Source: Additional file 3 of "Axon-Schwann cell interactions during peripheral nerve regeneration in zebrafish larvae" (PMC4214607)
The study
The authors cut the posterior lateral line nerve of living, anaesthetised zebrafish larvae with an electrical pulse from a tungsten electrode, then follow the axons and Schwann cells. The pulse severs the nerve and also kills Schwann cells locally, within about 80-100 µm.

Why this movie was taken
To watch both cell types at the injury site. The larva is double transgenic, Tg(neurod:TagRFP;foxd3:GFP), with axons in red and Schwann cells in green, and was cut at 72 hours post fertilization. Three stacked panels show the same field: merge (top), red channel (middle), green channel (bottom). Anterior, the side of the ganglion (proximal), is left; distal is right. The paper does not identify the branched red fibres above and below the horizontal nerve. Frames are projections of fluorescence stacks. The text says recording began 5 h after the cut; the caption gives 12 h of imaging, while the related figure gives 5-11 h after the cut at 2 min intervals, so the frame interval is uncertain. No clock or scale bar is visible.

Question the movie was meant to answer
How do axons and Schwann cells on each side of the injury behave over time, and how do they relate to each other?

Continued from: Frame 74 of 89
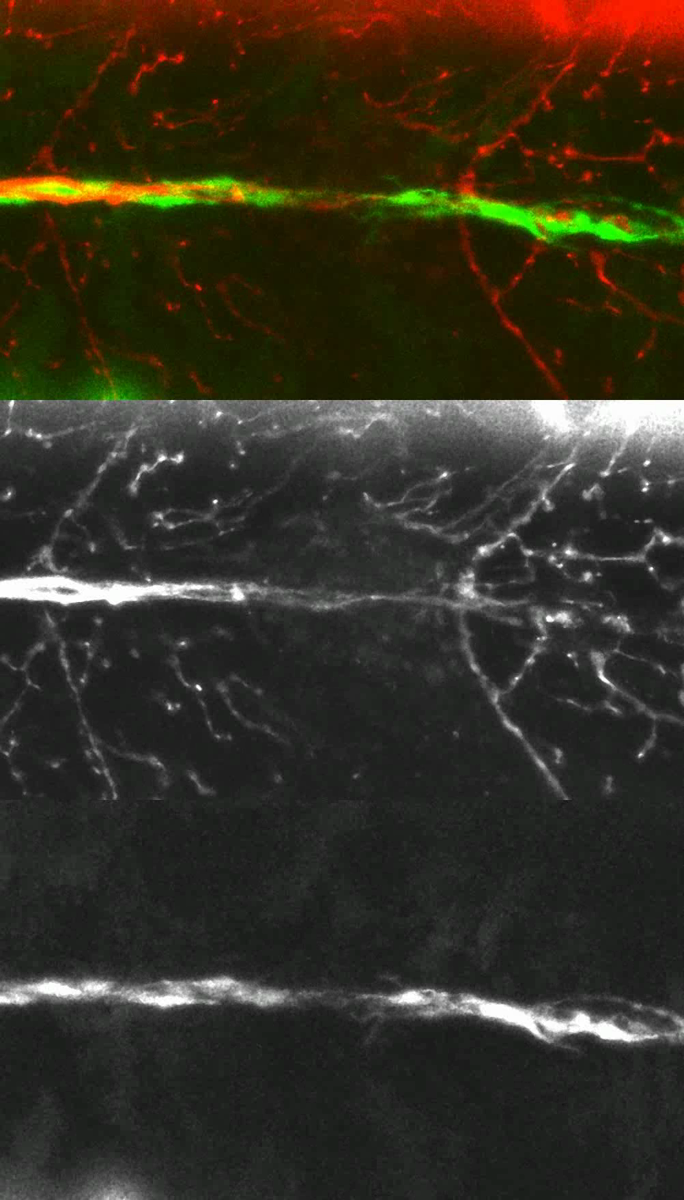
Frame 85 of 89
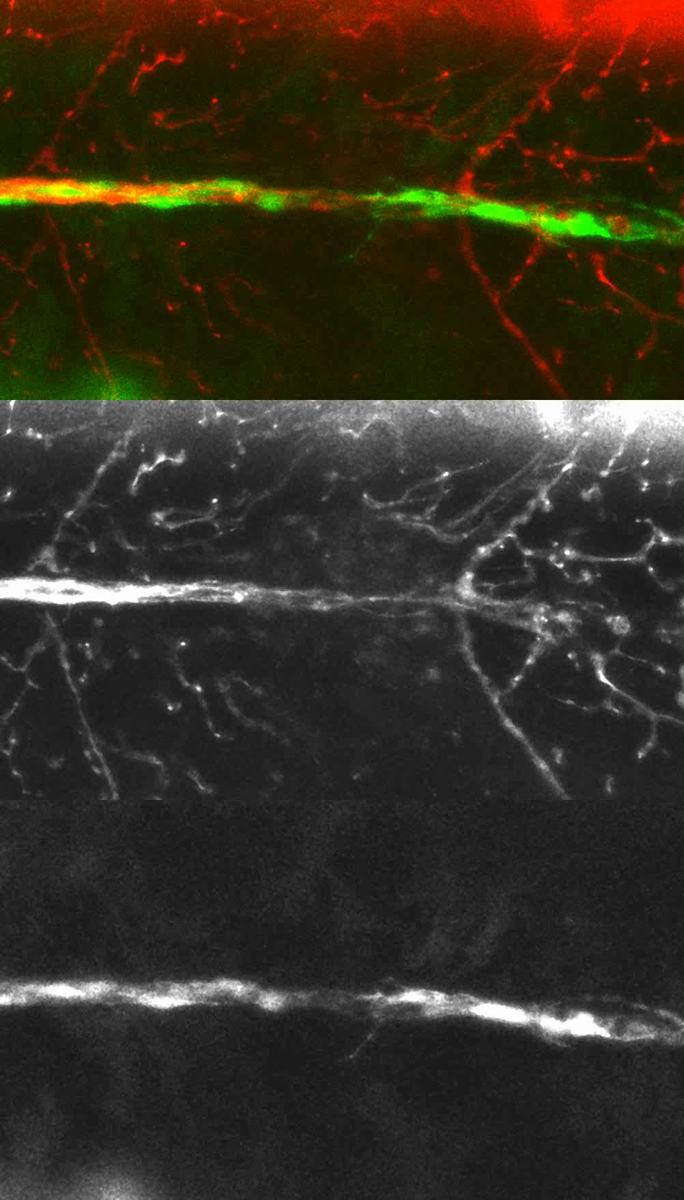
More than one axon path now spans the distal half of the gap. A thin TagRFP process leaves the main path near mid-gap, lengthens as a shallow arc beside it, and by the end of the interval reaches the crossing unidentified fibre. It is either a follower axon or a branch. The TagRFP path is also somewhat stronger across the proximal half, and the process growing along the distal Schwann cells has reached the debris clumps, which now hide its tip.

The oblique prong of a distal Schwann cell roughly doubles in length within about six frames, back toward the proximal side, to become a long, thin process. It then persists with little further growth and no visible axon beside it. Schwann cells therefore still probe without a detectable axon partner, even after axons have crossed, and this process outlasts the earlier short prongs.

The proximal GFP front has advanced little, while the distal one has moved somewhat farther in and faint GFP fills more of the gap. Farther distally, one debris clump has become a rounded, ring-like body within the GFP-bordered pocket, consistent with packaging in a vesicle, but not yet clearance.

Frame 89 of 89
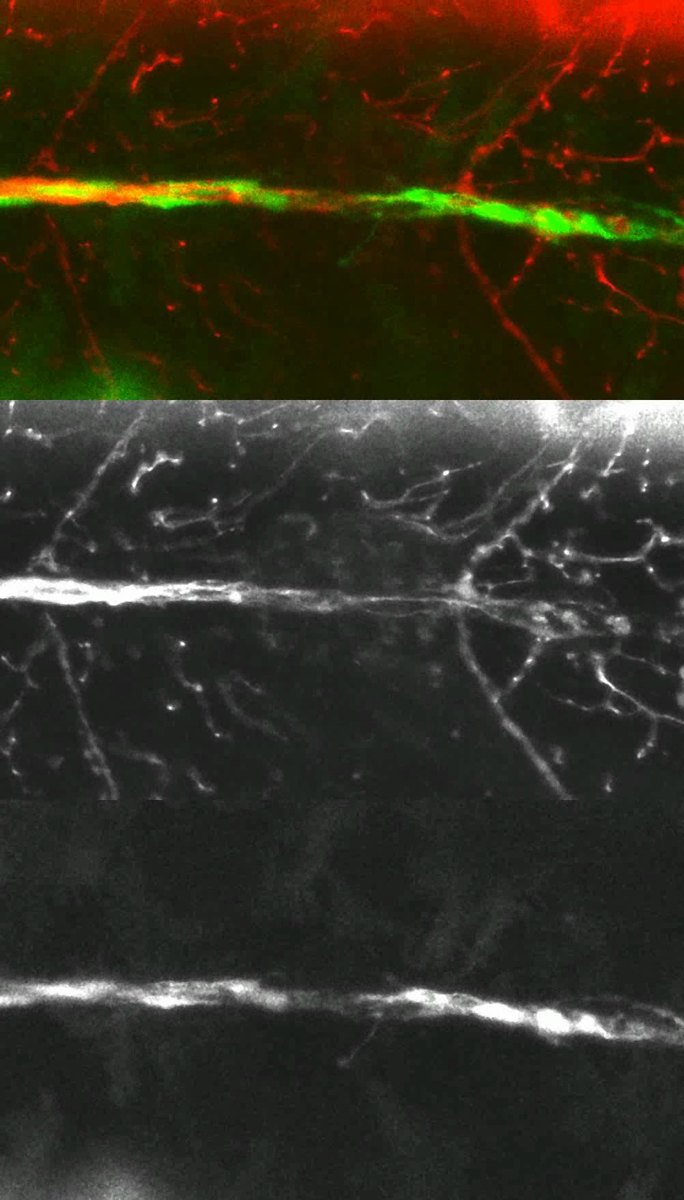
The repair stays in the same state to the end: axons span the gap on a thin path, while Schwann cells on both sides keep remodelling around it. The arched TagRFP strand beside the main path persists, so two separate axon processes, or two branches of one, now cross the distal half of the gap. Strong GFP remains sparse mid-gap, so glial coverage is still incomplete.

The oblique distal Schwann cell process persists, lengthens slightly and ends in a small swelling, probably an actin-rich exploratory tip, still with no visible axon beside it. Farther back, GFP beside the debris gathers into a rounder mass over the last two frames, probably cytoplasm shifting as the cell reshapes. The neighbouring ring-like TagRFP body looks less hollow and more irregular, so the vesicle reading is weaker; debris remains uncleared.

Overall, both cell types probed early, proximal glia thickened along the first axon processes and then stalled, and an axon crossed along the GFP thread while distal glia moved toward the stump. The movie supports mutual association, without establishing a single leader or restored function.

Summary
The lateral line nerve repairs a cut by regrowing axons from the proximal stump through a path shared with Schwann cells. Recording began about 5 h after the cut. It ended near 11 h or 17 h, depending on which stated duration applies, so later times are ranges that assume even spacing. The stated 2 min interval would make 89 frames only about 3 h, and a jump in the picture at frames 19-20 may hide a pause.

At the start, fine axon processes left a stalled proximal bundle, while surviving distal Schwann cells held axon fragments and extended into the gap. By frame 20 a thin GFP thread joined the two sides. Around frame 30 (7-9 h), the last large piece of distal axon and the strand leading from it broke up together. Proximal Schwann cells thickened past the stump mainly in frames 29-35, then stalled. The visible axons, having withdrawn to mid-gap, advanced again, met the distal Schwann cell tip by frame 52 (8-12 h), overlapped their thicker strand by frame 63 (9-13 h) and grew along it to the debris by about frame 77. A second axon strand or branch appeared beside the first in frames 77-85. At the end, strong GFP remained sparse mid-gap and debris persisted. Function was not tested.

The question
The movie answers this partly. Frames 1-19 show fine processes from both sides, with the distal Schwann cell front gaining ground while axon reach stays nearly constant. In frames 20-35 proximal Schwann cell signal thickens along an axon process already present. In frames 41-63 the order is reversed in the distal half, where an axon extends along a GFP thread already there. After the axon reaches them, distal Schwann cells keep moving toward the stump while the proximal front hardly moves. The two cell types are therefore closely associated and probably support each other, and the distal Schwann cells advance for longer.

No leader is established: a faint axon reached most of the way across in frame 20, alongside GFP. Contact, guidance and the proximal or distal origin of bridging glia remain unresolved in these projections.

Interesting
1. The largest piece of distal axon and its strand collapsed together in frames 28-30, inside a GFP-bordered space. It may have been the swollen end of a late-surviving axon undergoing Wallerian fragmentation, or enclosed debris rupturing. The collapse is clear, engulfment uncertain; in this nerve after a laser cut, losing leukocytes slowed debris clearance but losing Schwann cells did not [PMC3780720]. Membrane, lysosome and macrophage reporters with fast confocal stacks would test this.

2. A sprout without visible GFP beside it appeared by about frame 39, was longest near frame 56 and had nearly vanished by frame 65, while the axon on the GFP path advanced. Schwann cell contact may stabilise growth. Confidence is low, with one sprout, and in the paper's movie of a larva lacking Schwann cells (additional file 6) an axon still extends distally, though off course. Ablating the bridging Schwann cells and measuring sprout lifetimes across many larvae would test it.

3. After axons crossed, a distal Schwann cell sent a long process obliquely off the nerve, starting near frame 70, reaching most of its length by frame 80 and still present in frame 89. It may seek other cues or unjoined axons. The process is clear, its purpose unknown. Sparse labelling with an actin reporter, comparing larvae with and without regrowing axons, would test whether axons regulate it.

